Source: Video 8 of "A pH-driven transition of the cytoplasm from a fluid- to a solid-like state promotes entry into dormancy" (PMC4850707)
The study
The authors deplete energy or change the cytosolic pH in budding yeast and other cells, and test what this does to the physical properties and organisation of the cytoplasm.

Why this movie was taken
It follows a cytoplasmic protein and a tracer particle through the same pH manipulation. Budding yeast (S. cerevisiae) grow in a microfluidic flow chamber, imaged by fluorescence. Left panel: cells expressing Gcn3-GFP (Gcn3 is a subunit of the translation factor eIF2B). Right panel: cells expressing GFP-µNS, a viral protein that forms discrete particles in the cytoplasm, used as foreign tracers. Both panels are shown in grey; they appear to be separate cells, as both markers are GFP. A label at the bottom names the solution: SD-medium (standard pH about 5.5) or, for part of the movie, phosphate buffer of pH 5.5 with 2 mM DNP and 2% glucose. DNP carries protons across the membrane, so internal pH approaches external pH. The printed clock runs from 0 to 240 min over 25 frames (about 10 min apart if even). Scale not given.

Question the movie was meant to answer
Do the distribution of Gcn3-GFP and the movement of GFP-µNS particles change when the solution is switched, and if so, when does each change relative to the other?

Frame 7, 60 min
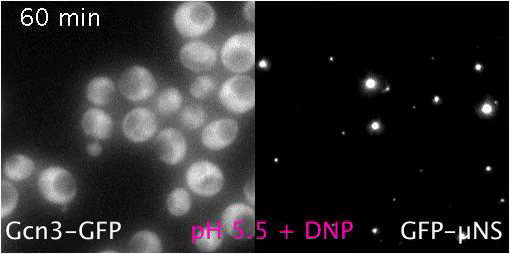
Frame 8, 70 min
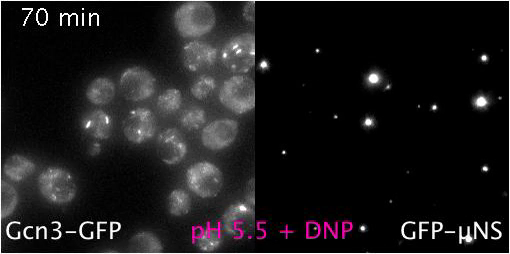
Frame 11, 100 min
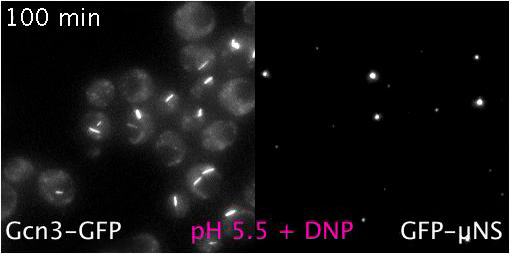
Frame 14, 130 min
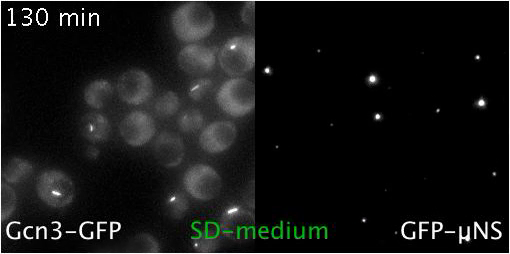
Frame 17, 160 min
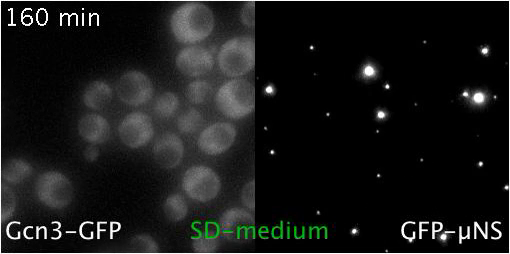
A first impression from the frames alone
Long eIF2B rods keep turning in acid while tracer particles stay nearly fixed. Seen: between 90 and 120 min many Gcn3 rods change orientation by large angles from frame to frame, and some also move across the cell, while cell outlines barely change. Most GFP-µNS particles hold position over the same frames. Inference: if the acid cytoplasm behaved as a uniform solid, a rod a large fraction of a cell diameter long should be at least as hindered as a small particle. The rods may lie in a still-fluid zone, ride on vacuole or organelle movement, turn over at their ends, or sit in cells less acid than the µNS cells. Whole-cell rotation is not excluded.

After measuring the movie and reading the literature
Protein rods keep shifting in acid-stiffened yeast
In one movie of acidified yeast, rods of the protein eIF2B were seen at a clearly different angle in 13 of 22 ten-minute steps (8 of 11 cells), while foreign particles in other cells, in the neighbouring panel, hardly moved.

The test that would settle this, rods and tracers in one cell, cannot be made here: the panels show different cells and, by the strain table, probably different backgrounds (BY4741 and W303). Nor can rods be checked in a second movie. What follows is one field per marker.

When yeast cytosol is driven to pH 5.5 with DNP, the paper reports that GFP-µNS particles stop moving and that this coincides with protein assembly. The eIF2B rods that form do not look frozen. In frames fully inside the DNP period (90-110 min), 13 of 22 linked rod steps differ by more than 30°, in 8 of 11 cells, with a median shift of 5.2 px. µNS spots shift by a median of 0.27 px in 44 steps; the same tracker finds 3.4-3.9 px in normal medium. The µNS arrest recurs in both acid episodes of Video 3 and is absent at pH 7.5 with DNP.

Drift does not explain it, and some rods hold their angle within 1-2°. Cell C is the clearest case: one rod stays at 21-23°, its neighbour goes from 2° to 106°, and landmarks turn by 6° or less. In cell B the angle between two rods changes. Cell A goes the other way: its two rods turn together, as a rotating interior would give. Cells with one rod were not tested for rotation.

Rod identity is the other weakness. Only 14 of 22 steps keep rod length within 20%, two links in cell B were swapped, and turns are close to random, as replacement or wrong linking would also give. Still, 8 of the 14 length-matched steps exceed 30°. Rods do not pivot about a fixed end, and a brightfield organelle control was uninformative.

The likeliest cause, untested here, is local: bundles sit where they can move, while tracers are trapped in or stick to the matrix. eIF2B bundles in energy-depleted cells occupied ribosome-free space. The nearest paper tracked Gcd2 and other filaments sub-diffusing in starved yeast, so moving eIF2B filaments are known. Probe-dependent mobility is known too. What remains is the contrast with arrested tracers at imposed pH 5.5.

The paper's figures that I opened are stills of rods or µNS statistics; Figure 6-supplement 1 was not opened and no calls remain. Keyword searches found no comment on rod motion. If two-colour imaging shows rods and particles stopping together in one cell, this reading fails.

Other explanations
1. Strain or pH difference between panels (about 22%): Gcn3-GFP is listed in BY4741 and µNS in W303. pH reaches about 5.5 in 10-20 min in W303 pHluorin cells; never measured in Gcn3 cells. Against: Gcn3 assembles by frame 8 and dissolves after frame 13, so those cells respond to the switch. 
2. Growth, fusion, turnover or replacement of rods, or wrong links (about 18%): 8/22 links change length by more than 20%, two links in B were swapped, turns are near random. Against: 8 of the 14 length-matched links still turn >30°. Pivoting about a fixed end is not supported: less-moved end 4.4 px, random null 4.4 px. 
3. Rotation of the cell or of its interior as a block (about 12%): fits cell A, untested in single-rod cells; against it in B and C. 
4. Drift, splice or measurement noise (about 3%): no drift, still rods in the same frames.

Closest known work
Nearest: PMC4920916 (opened, passages). Live tracking in diauxic/stationary budding yeast in PBS, including Gcd2 (eIF2B-delta, n=289): filaments sub-diffuse. Same: eIF2B filaments move in starved yeast. Left as new: reorientation at an imposed pH 5.5, set against arrested tracers in the same treatment, though in other cells. 
PMC7358136 (opened, passages): eIF2B filaments on acidification, ribosome-free space; no mobility measure found; its Movie 1 could not be viewed and may show the same. 
PMC4011332 (opened, passages): Gln1 filaments at pH 6 with videos not viewed; no mobility measure found. 
PMC9996311 (opened, passages): µNS and mRNPs respond oppositely to glucose starvation; no filaments. 
PMC4232767 (opened, passages): moving CTP synthase filaments in fission yeast. 
PMC6220823 (opened, passages): the same kind of structure in HeLa. 
PMC4811765, PMC6857596: abstracts only.

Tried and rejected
First µNS tracking picked up label text and gave false near-zero medians; redone without text. Pivoting about one rod end: not supported. Video 2 granules as organelle control: 8-56% matched, shows nothing; patch correlation there is dominated by walls and focus. My earlier statement that rods mostly keep similar length was too strong (14/22 within 20%), as was excluding cell rotation in general (tested in few cells). Viscosity estimate: not possible without scale and with 10-min steps.

